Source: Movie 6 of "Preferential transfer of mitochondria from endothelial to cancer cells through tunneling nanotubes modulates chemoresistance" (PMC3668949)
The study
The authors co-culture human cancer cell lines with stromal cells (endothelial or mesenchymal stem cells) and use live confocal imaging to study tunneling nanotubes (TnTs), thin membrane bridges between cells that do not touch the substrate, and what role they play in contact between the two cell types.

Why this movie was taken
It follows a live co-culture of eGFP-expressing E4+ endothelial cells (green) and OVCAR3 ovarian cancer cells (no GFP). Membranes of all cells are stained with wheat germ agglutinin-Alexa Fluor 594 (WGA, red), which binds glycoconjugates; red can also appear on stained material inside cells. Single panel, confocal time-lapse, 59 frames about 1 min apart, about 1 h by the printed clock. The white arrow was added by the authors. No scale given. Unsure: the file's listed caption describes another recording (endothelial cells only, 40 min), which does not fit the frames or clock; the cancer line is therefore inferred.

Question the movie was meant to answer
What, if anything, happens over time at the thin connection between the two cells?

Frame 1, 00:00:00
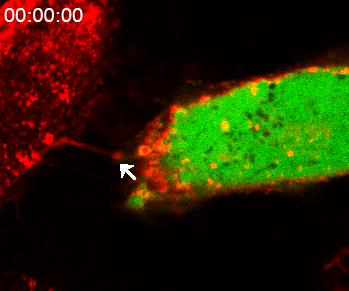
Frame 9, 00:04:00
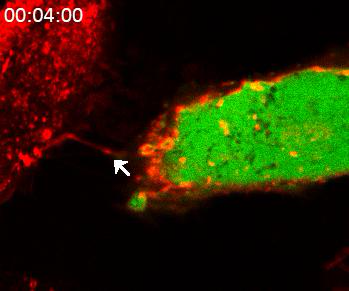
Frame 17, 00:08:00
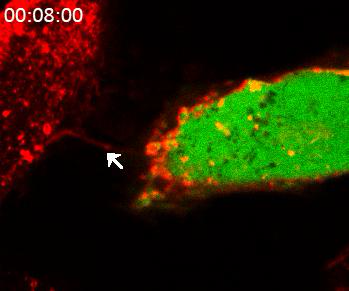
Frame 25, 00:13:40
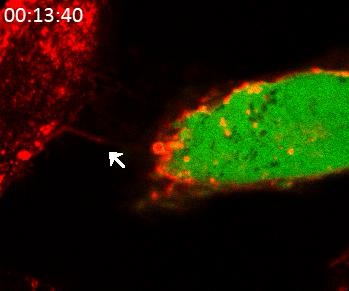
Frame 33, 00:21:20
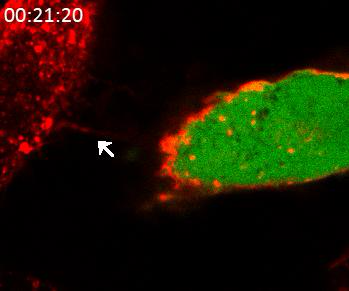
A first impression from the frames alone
The thick inner segment of the thread shortens while the total span lengthens, so it may be a membrane reservoir drawn into the thin strand rather than cargo. Seen: the bright inner segment shrinks from most of the gap at 0 min to a short cap by about 32-36 min. Over the hour the endothelial edge retreats and the base climbs the cancer cell, so the base-to-cell distance grows by roughly half (rough estimate from the contact sheets). The thread does not visibly snap, and the fainter outer part takes up a growing share. Known: membrane tethers lengthen by drawing membrane from reservoirs and can keep a sharp thick-to-thin boundary. Inference: the 'moving swelling' may be that boundary sliding toward the cancer cell as the gap opens. This is a third reading beside cargo transport and tip retraction. The early fast step came before most of the retreat, which counts against a purely stretch-driven process.

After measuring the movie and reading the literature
Thread's thick part shrinks out of step with stretching
In one filmed thread between a cancer cell and an endothelial cell, the bright thick part shrinks back toward the cancer cell over about 27 minutes, out of step with the widening gap and with a compact bead at its tip, so simple stretching of a membrane store does not explain it well; the cause was not tested.

The mechanism here is untested: no actin label, second membrane colour, z-stack or controlled pulling exists in these files, and everything measured comes from 1 thread in 1 movie.

Two cells drift apart with a thread between them. At first it is bright over most of its length, ending in a bead close to the endothelial cell. Over 27 minutes this bright part withdraws toward the cancer cell until a short cap remains, and a fainter strand takes its place. A kymograph straightened along the thread confirms this: the bead/tip moves from 57 to 15 px from the bend while the span to the endothelial edge grows from 75 to 102 px, and to 134 px by the hour. The first reader saw the shrinkage correctly but underestimated the widening, which is 79%.

Membrane drawn from a thick reservoir as the gap opens predicts that the two motions go together. Between 9.5 and 27 minutes they do. Outside that they do not. The fastest withdrawal, 14 px in five minutes, came with almost no change in gap, also in image coordinates. From 5 to 9.5 minutes the gap opened and the tip stood still. In the last half hour the gap grew about 30 px and the cap edge crept 5-10 px. A compact bead is present; it kept about 75-90% of its excess signal through the fast step (4076 to 3008-3665), then faded. At frames 9-10 the strand beyond it was as bright as behind, so bead and step start as two things.

I favour retraction of the cancer-cell side (about 45%). The segment shortens without dimming per length, and weak green in frames 1-3 lies on the thread from the bead outward, as if the bead marked a meeting point of two cells. That last step is inference.

Several results count against me. The base cap loses signal (8600 to 3400) during most of the shortening and gains only late. One of 11 lags (+0.43, shortening about 6 minutes after widening) would suit delayed stretch, and the negative zero-lag correlation is biased by a shared origin. The thick loss and thin gain agree within a factor of two. A fixed landmark blurs, so focus may have shifted. Cargo, as the authors say, remains possible. Late continuity cannot be judged because of compression blocks.

A shrinking bright segment with a thin remainder appears by eye in 2 of 3 usable other movies (not). The paper reports the moving stain as transfer and prints bright-and-dim threads as stained content (Fig 3C), with none of these measurements in what I read; Figs 1 and 4-6 were not viewed. Beads and tensed tubules on nanotubes are known. The residue is a caution: stain moving along a separating thread is not by itself evidence of transport.

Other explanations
1. Cargo transport (authors' caption), about 22%. For: compact bead, most of its excess kept over about 14 px, moving toward the cancer cell, separable from the step at frames 9-10. Against: it stalls, loses two thirds of its excess by about 10 min, later is only the end of the bright segment, and arrival in the cell is not seen. Cargo riding a retracting tip fits both readings.

2. Stretch-driven draw from a thick reservoir (the reader's reading), about 17%. For: from 9.5 to 27 min both advance; loss of thick segment from frame 20 to 38 (about 28 px x 230, about 6400) is within a factor of two of the outer strand's gain (about 3500-4000, rough); inner brightness per length is kept, as in tube-to-tube draw; one lag of +0.43. Against: 14 px early shift with almost no gap change; 5-9.5 min gap opening with no shift; last half hour gap +30 px with only 5-10 px of shift while the cap gained signal; compact bead.

3. Focus change along a tilted thread in one plane, about 12%. For: single plane; outer strand slightly wider (FWHM mostly 7-8 vs 6 px); lower-left landmark blurs (0.244 to 0.158) while cells sharpen. Against: abrupt, bead-tipped edge early; lower-right landmark equally sharp. No z-stack, so untested.

4. Snapped thread recoiling, about 3%. A faint outer strand stays in line; a recoil would be fast, without a stall. Continuity unresolved.

5. Bleaching or display scaling alone: rejected as sole cause; the boundary moves and inner brightness per px does not fall.

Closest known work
Nearest, opened: PMC3668949, the source. Same movie and same moving bright part, read as transfer. What is left as new: in this 1 thread, the measured mismatch between shortening and gap widening, and the bead being separable from the thick-to-thin step.

PMC9806176 (opened, passages): urothelial TNTs differ in thickness and were bent with optical tweezers, with membrane tethers extracted. Same: behave as tensed membrane tubules. Differs: no shortening thick segment followed in time in the passages read.

PMC7018976 (opened, passages): theory of beads on membrane nanotubes from tension and protein/stiffness heterogeneity, citing earlier pearling experiments. Same: a bead need not be cargo. Differs: model, no moving thick-to-thin boundary.

Abstract only: PMC6334941 (solid body in a tube pulled from a membrane reservoir), PMC7617726 (swellings on retraction fibers), PMC9551289 (TNT mechanics).

Veranic 2008 (moving dilations on nanotubes) is known to me only from memory and as a citation in PMC7018976; not found to open. Searches: checks.

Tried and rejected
Automatic step detector: failed in several early frames (locked onto the bend, x~75), so bead position was used before frame 38 and the step edge afterwards. First EC-edge detector: failed for frames 1-9 (locked onto the bead); replaced by a higher-threshold search beyond 66 px. Bleach correction: references disagree (51-83%), so raw values are given. Bead integration in frames 4, 7 and 13-19: arrow overlaps, discarded. Free end of the outer strand at x=144: a compression block edge, discarded. Faint green on the inner thread (2-5): attributed to colour compression bleed. Rate correlation: biased negative by the shared origin, so not used as main evidence; lags show no clear peak. No scale bar, so no speed in micrometres.

